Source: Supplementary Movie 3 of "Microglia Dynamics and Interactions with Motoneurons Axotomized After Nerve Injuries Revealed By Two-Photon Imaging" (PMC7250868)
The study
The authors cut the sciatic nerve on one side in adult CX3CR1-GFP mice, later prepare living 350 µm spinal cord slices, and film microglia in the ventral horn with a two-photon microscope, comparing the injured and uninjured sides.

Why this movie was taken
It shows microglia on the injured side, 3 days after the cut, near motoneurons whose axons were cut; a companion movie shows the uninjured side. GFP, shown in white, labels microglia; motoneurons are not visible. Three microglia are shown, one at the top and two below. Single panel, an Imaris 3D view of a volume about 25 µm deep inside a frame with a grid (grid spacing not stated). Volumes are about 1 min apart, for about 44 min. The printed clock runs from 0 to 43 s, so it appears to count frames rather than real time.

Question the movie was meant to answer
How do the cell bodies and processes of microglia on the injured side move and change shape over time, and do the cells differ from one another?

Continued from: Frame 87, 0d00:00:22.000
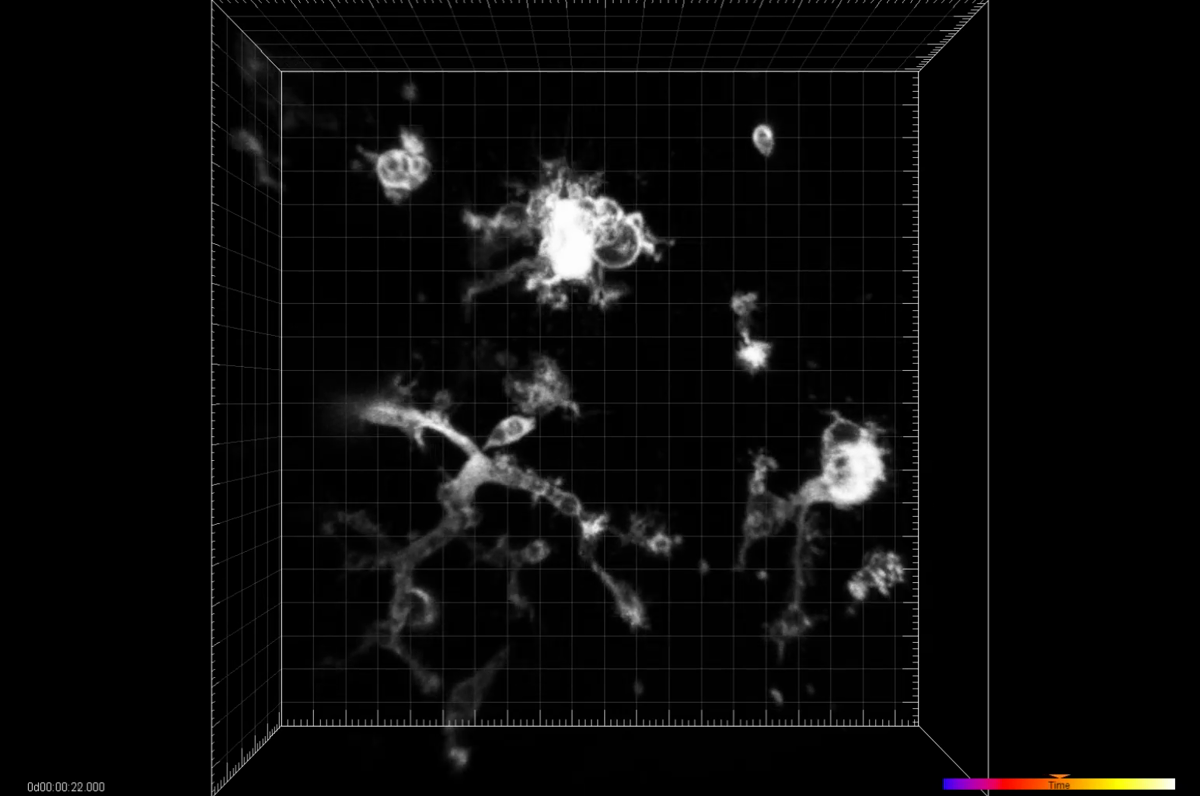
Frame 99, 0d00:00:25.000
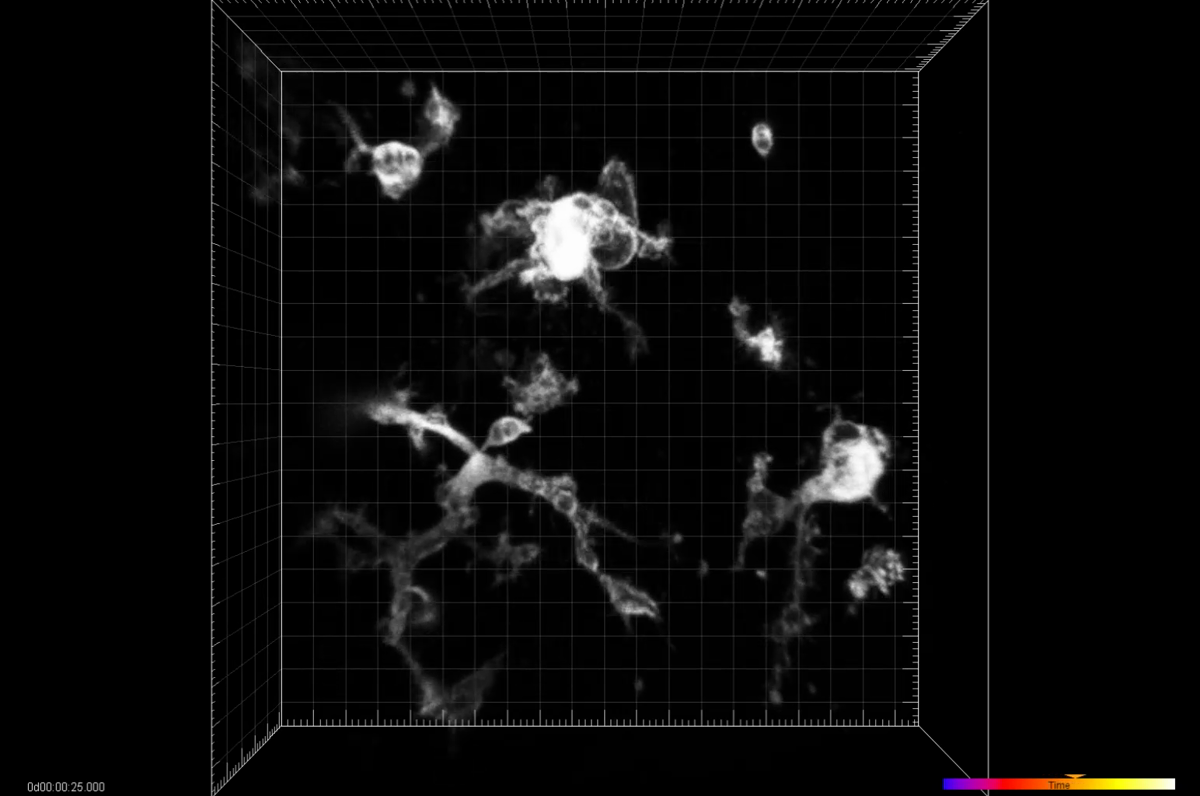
The lower left microglion prunes one arm of its fork and keeps the other. The losing tip first bursts into a fine spray of filaments within about a minute, then withdraws to a thin strand, while its sister lengthens and reopens into a hollow-looking lobe. The filaments are probably filopodia, sampling briefly before the branch is dropped, and the bright knot at the fork disperses. A knobbed lower branch also lengthens until it appears to meet a dim, spindle-shaped GFP-positive profile, possibly part of another cell, though overlap could mimic contact. Its C-shaped cup stays open around an unlabelled space.

The upper cell clears its bristles and raises a smooth, rounded lobe above the compartment cluster, which soon narrows and pleats. Its dim interior and bright rim suggest a thin sheet or shell rather than a cytoplasm-filled bleb. The slender process on one lower flank persists, and a second, thinner one with a spread tip shoots out from the other. The large ring keeps its outline but has almost lost its last inner ring, which may have merged with it or moved out of overlap.

The small vacuolated body sends out a stalked lobe and a thin process on a new side. The lower right cell lengthens its distal process; all three bodies stay anchored.

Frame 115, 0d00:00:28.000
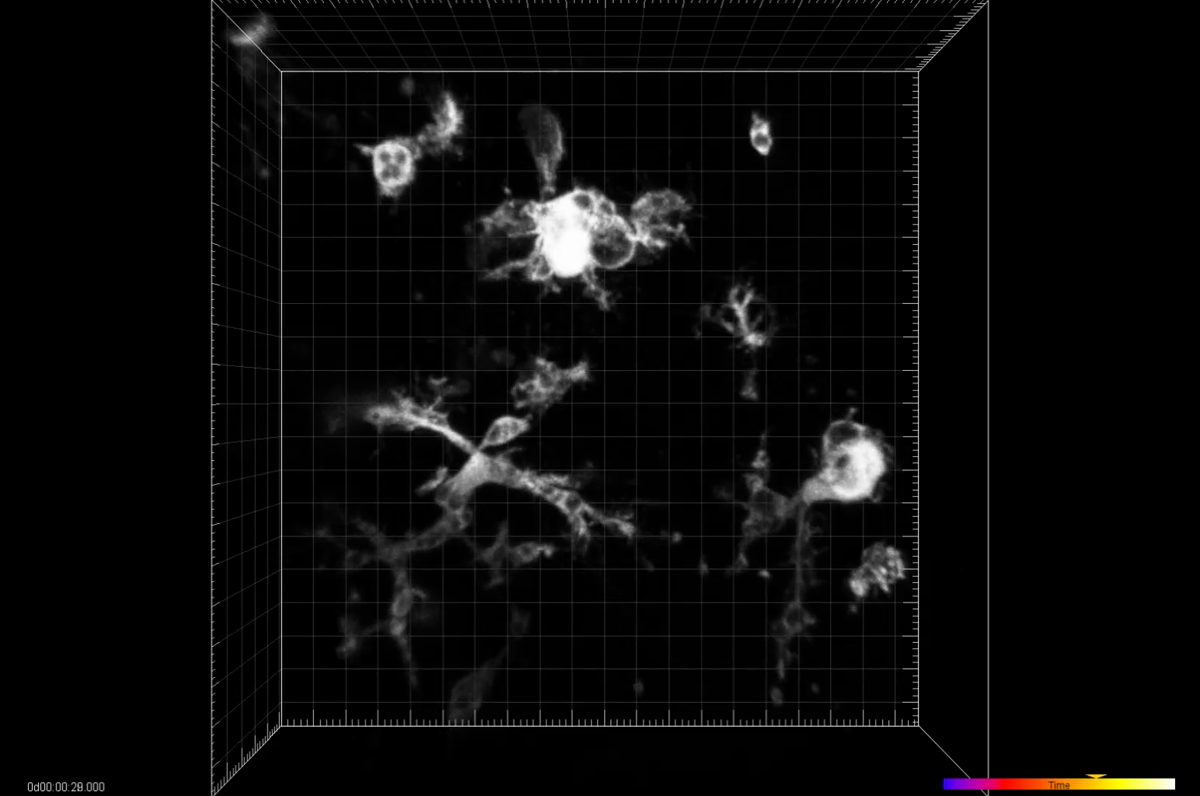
The lower left microglion now abandons the arm it had kept, so retaining one fork was only a pause. Over about two minutes the hollow-looking lobe shrinks and the arm bristles, then it withdraws most of its length, leaving a shorter process at a new angle. Fine twigs sprout on the opposite branch, so remodelling is local. The lower branch and the dim spindle-shaped profile separate, so any contact was brief. The C-shaped cup loses its far rim and shrinks to a short curved arm, without an obvious sealed compartment left in its place.

The upper cell collapses the lobe above its cluster, while the neighbouring knob branches, opens into petals and becomes a broad, stalked sheet within about a minute, then crumples. A second lobe curls and lengthens into a thin paddle, again showing independent protrusion sites. The thinner of its two lower processes fades and shortens within a few minutes, while the one on the opposite flank remains, so these slender processes differ in lifetime.

The fragment's dense knot bursts into spikes that become arched branches, probably by renewed actin assembly. The lower right cell's body spot stays in the same place, which favours a vacuole; its cap persists.

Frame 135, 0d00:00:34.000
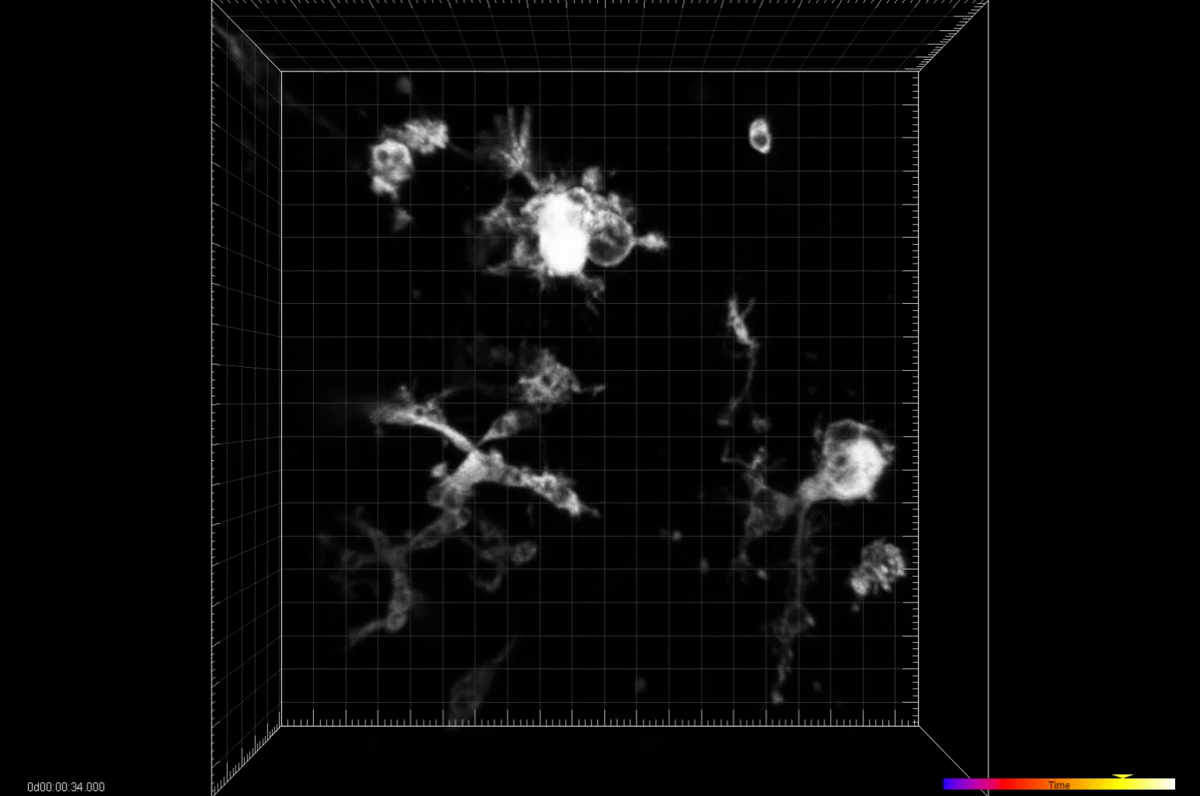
The upper microglion dismantles both large probes and soon builds new ones, so its protrusion keeps turning over rather than winding down. Its stalked sheet shrinks in about three minutes to a small knob that then holds beside the compartment cluster, while the paddle shortens and crumples. A curved flap briefly arches over the cluster, then a hooded lobe beside it gives way to a fan of straight spikes within about a minute. The spikes are probably actin bundles or retraction fibres exposed as the sheet between them withdraws. The large ring keeps its outline, and a faint line begins to cross its interior.

The fragment narrows its arched branches and sends a thin tail toward the lower right cell, whose own fine process ends nearby; contact cannot be confirmed. The small vacuolated body frays its lobe and extends a new process on its opposite side.

The lower left cell flares its shortened arm into fine filaments, then tapers it to a blunter tip, continuing the retraction. The lower right cell's cap broadens around its body, while the dark spot in the body holds its place and contrast, again favouring a lasting compartment.

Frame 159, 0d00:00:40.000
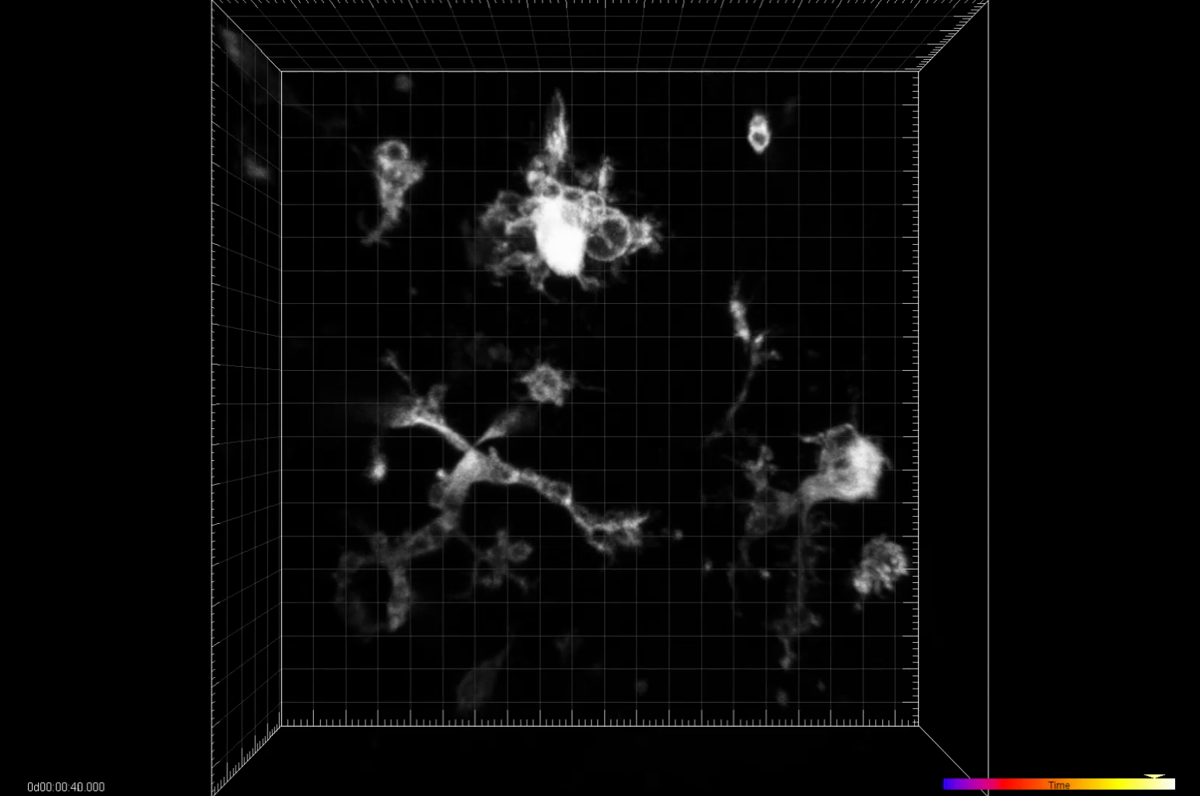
The lower left microglion reverses its long retraction: the blunted arm bends at its tip and lengthens steadily over several minutes, ending in a ragged, forked process. Its shaft and round compartments stay in place, so the branch works as a stable base for repeated probing. Another branch of this cell sprouts a twig, and its faint lower branches now curve around an unlabelled space. They may be wrapping something, but chance overlap of branches could look the same.

The upper cell replaces its spikes within about a minute with a broad, bright-rimmed dome over the cluster, which soon gives way to separate fans and bristles. Meanwhile its knob balloons into a stalked, hollow-looking paddle, then frays and shortens to a tuft. The large ring is now crossed by a clear line, perhaps a partition between two compartments pressed together or a fold lying over it. Some small rings beside it may be newly formed phagosomes or macropinosomes, but similar rings were already there.

The fragment's tail loses its forked, swollen end and shortens, then grows thin again along a path beside the lower right cell's fine process, so no lasting contact is evident. That cell's cap opens into a side flap, so it is a less stable structure than I suggested. The vacuolated body stretches out of its rounded shape into a tapering one.

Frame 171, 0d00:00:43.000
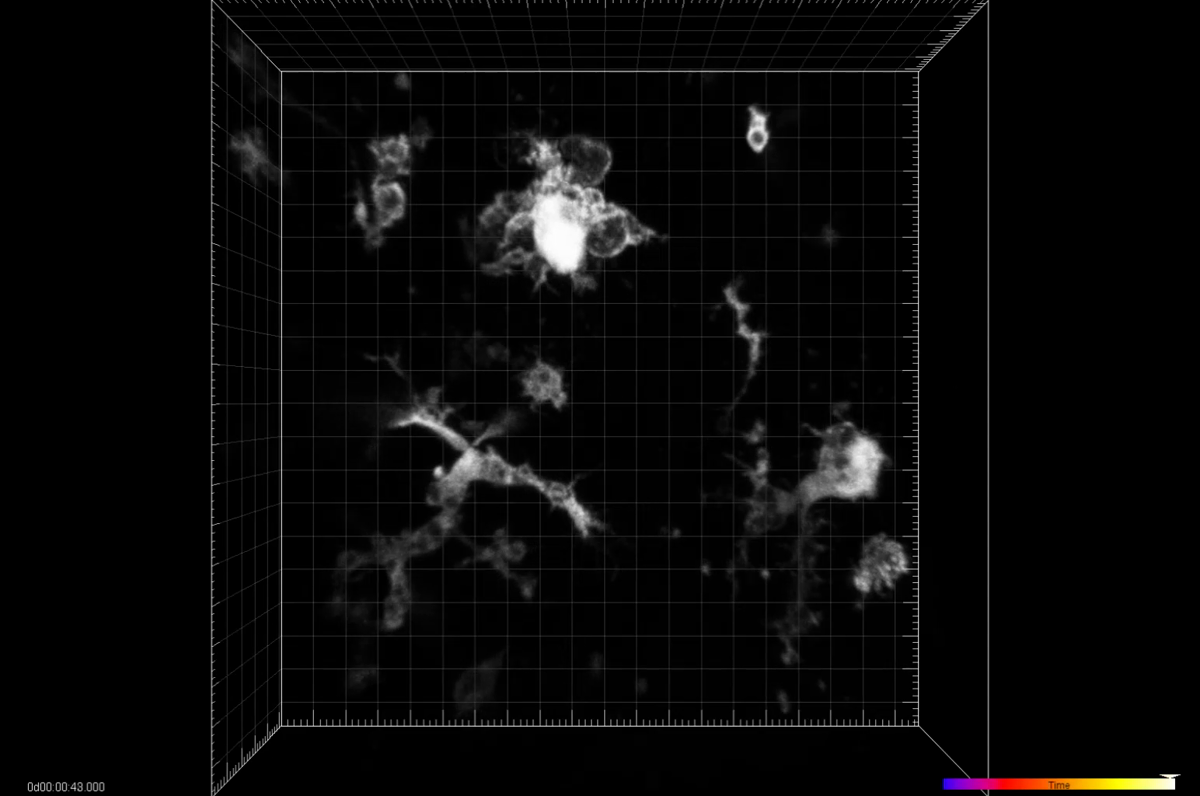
The microglia end the movie still rebuilding around anchored bodies, with no sign of settling. The upper cell stretches the bristly spike above its body into a long, curved sheet within about a minute, then draws it back into two lobes. One crumples into bristles while the other rounds into a thin-walled balloon. Its dim interior could be an enclosed fluid space or a cupped sheet, and earlier look-alikes here collapsed. The large ring keeps its outline as the line across it breaks up, so its contents or overlying folds still change, but it remains the best candidate for a true phagosome or vacuole.

The lower left cell quickly gives up its regained reach: the forked tip shortens, briefly forms a ring, and becomes a blunt, bristly end. Its lower loop also becomes less complete, weakening my suggestion of wrapping. The lower right cell mainly folds its side flap back. The small vacuolated body pinches in the middle into two lobes, each around a dark compartment.

The cells therefore differ in style, with sheets cycling around the compact upper body and branch-tip probing in the lower left cell, but none migrates. Whether injury causes this requires the uninjured side.

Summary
Sciatic nerve cut injures motoneuron axons far away, and in other work CSF1 made by those motoneurons activates nearby microglia (PMC9265514). Three days after the cut, these microglia remodel continuously around anchored bodies (times are clock readings, about one real minute per unit). The compact upper cell raises ruffles, lobes and sheets from several sides, each lasting a few minutes: lobes on its far side at 12, a long sheet toward a neighbouring fragment at 16, a ribbed blade at 19, a stalked sheet at 28 and a balloon-like lobe at 43. Actin assembly probably drives them, and many are probably phagocytic cups. Its large ring keeps its outline throughout, while the smaller rings within it are lost from view by about 26. The lower left cell keeps its main branches but extends, forks and retracts their tips, withdrawing one arm by 28 and regrowing it by 40 before shortening it again. One of its lower branches holds an open C-shaped cup from about 17 to 26. The lower right cell remains polarised, with early veils and later changes mainly in its cap and fine processes.

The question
The movie answers the descriptive question clearly for these three cells. Their bodies shift by about half a body width or less, and part of that is drift shared with a small neighbouring profile, so I see no clear migration. Their processes change greatly. The upper cell differs between 10, 19, 28 and 43 as broad sheets come and go almost directly from its body, whereas the lower left cell retains its branching plan and forms lobes and cups at branch ends. The lower right cell is quieter: about 18% of its labelled area changes per minute in the first third, but only about 7% in the last, against more than 20% throughout in the other two. The cells therefore differ in both shape and style of motion.

The injury response is only partly addressed. In the companion uninjured-side movie, a single cell keeps long thin branches with small bulbs at their ends. A similar share of labelled area turns over each minute (about 23%, against 26% here), but broad new sheets are fewer and smaller. This suggests that injury changes the style of motion more than its overall pace. With one control cell, three injured-side cells, slices that themselves provoke microglia (PMC11208608) and no visible motoneurons, it stays a suggestion.

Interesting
First, the upper cell's large ring outlasts its many transient cups, yet its inner rings disappear and a line later crosses it. It is probably a phagosome whose contents merge or move, though shifting overlap in depth could look similar. I am confident that the outline lasts, less so about its contents. Fluorescent dextran, labelled motoneuron membrane and LAMP1 staining could separate fluid uptake, engulfment and digestion.

Second, cups differ in lifetime. The upper cell's last a minute or two, while the lower left cell's C-shaped cup stays open for roughly ten minutes, then loses its far rim without clearly sealing. In related work, microglia in the first week after nerve injury extend processes ending in phagocytic cups to motoneurons and then retract them (PMC9265514). An unseen target may hold the longer cup open, but that is a guess; labelling motoneurons would test it.

Third, the upper cell's protrusions switch on and off independently, which suggests local control. Brief ATP release events are another possible trigger, since in brain slices they draw microglial processes within 1–3 min (PMC11208608). An actin reporter with Rac or Arp2/3 inhibition, and an ATP sensor with P2Y12 block, would separate these.

Fourth, isolated GFP-positive bodies remodel vigorously, including the beaded fragment and a vacuolated body that sprouts from 13 and pinches into two ringed lobes by 43. They are probably parts of cells outside the volume, but detached living fragments or monocytes are possible: CX3CR1-GFP labels some monocytes, and CCR2-positive blood cells enter the ventral horn after sciatic transection (PMC9265514). Deeper volumes and a CCR2 reporter would help; confidence in their identity is low.

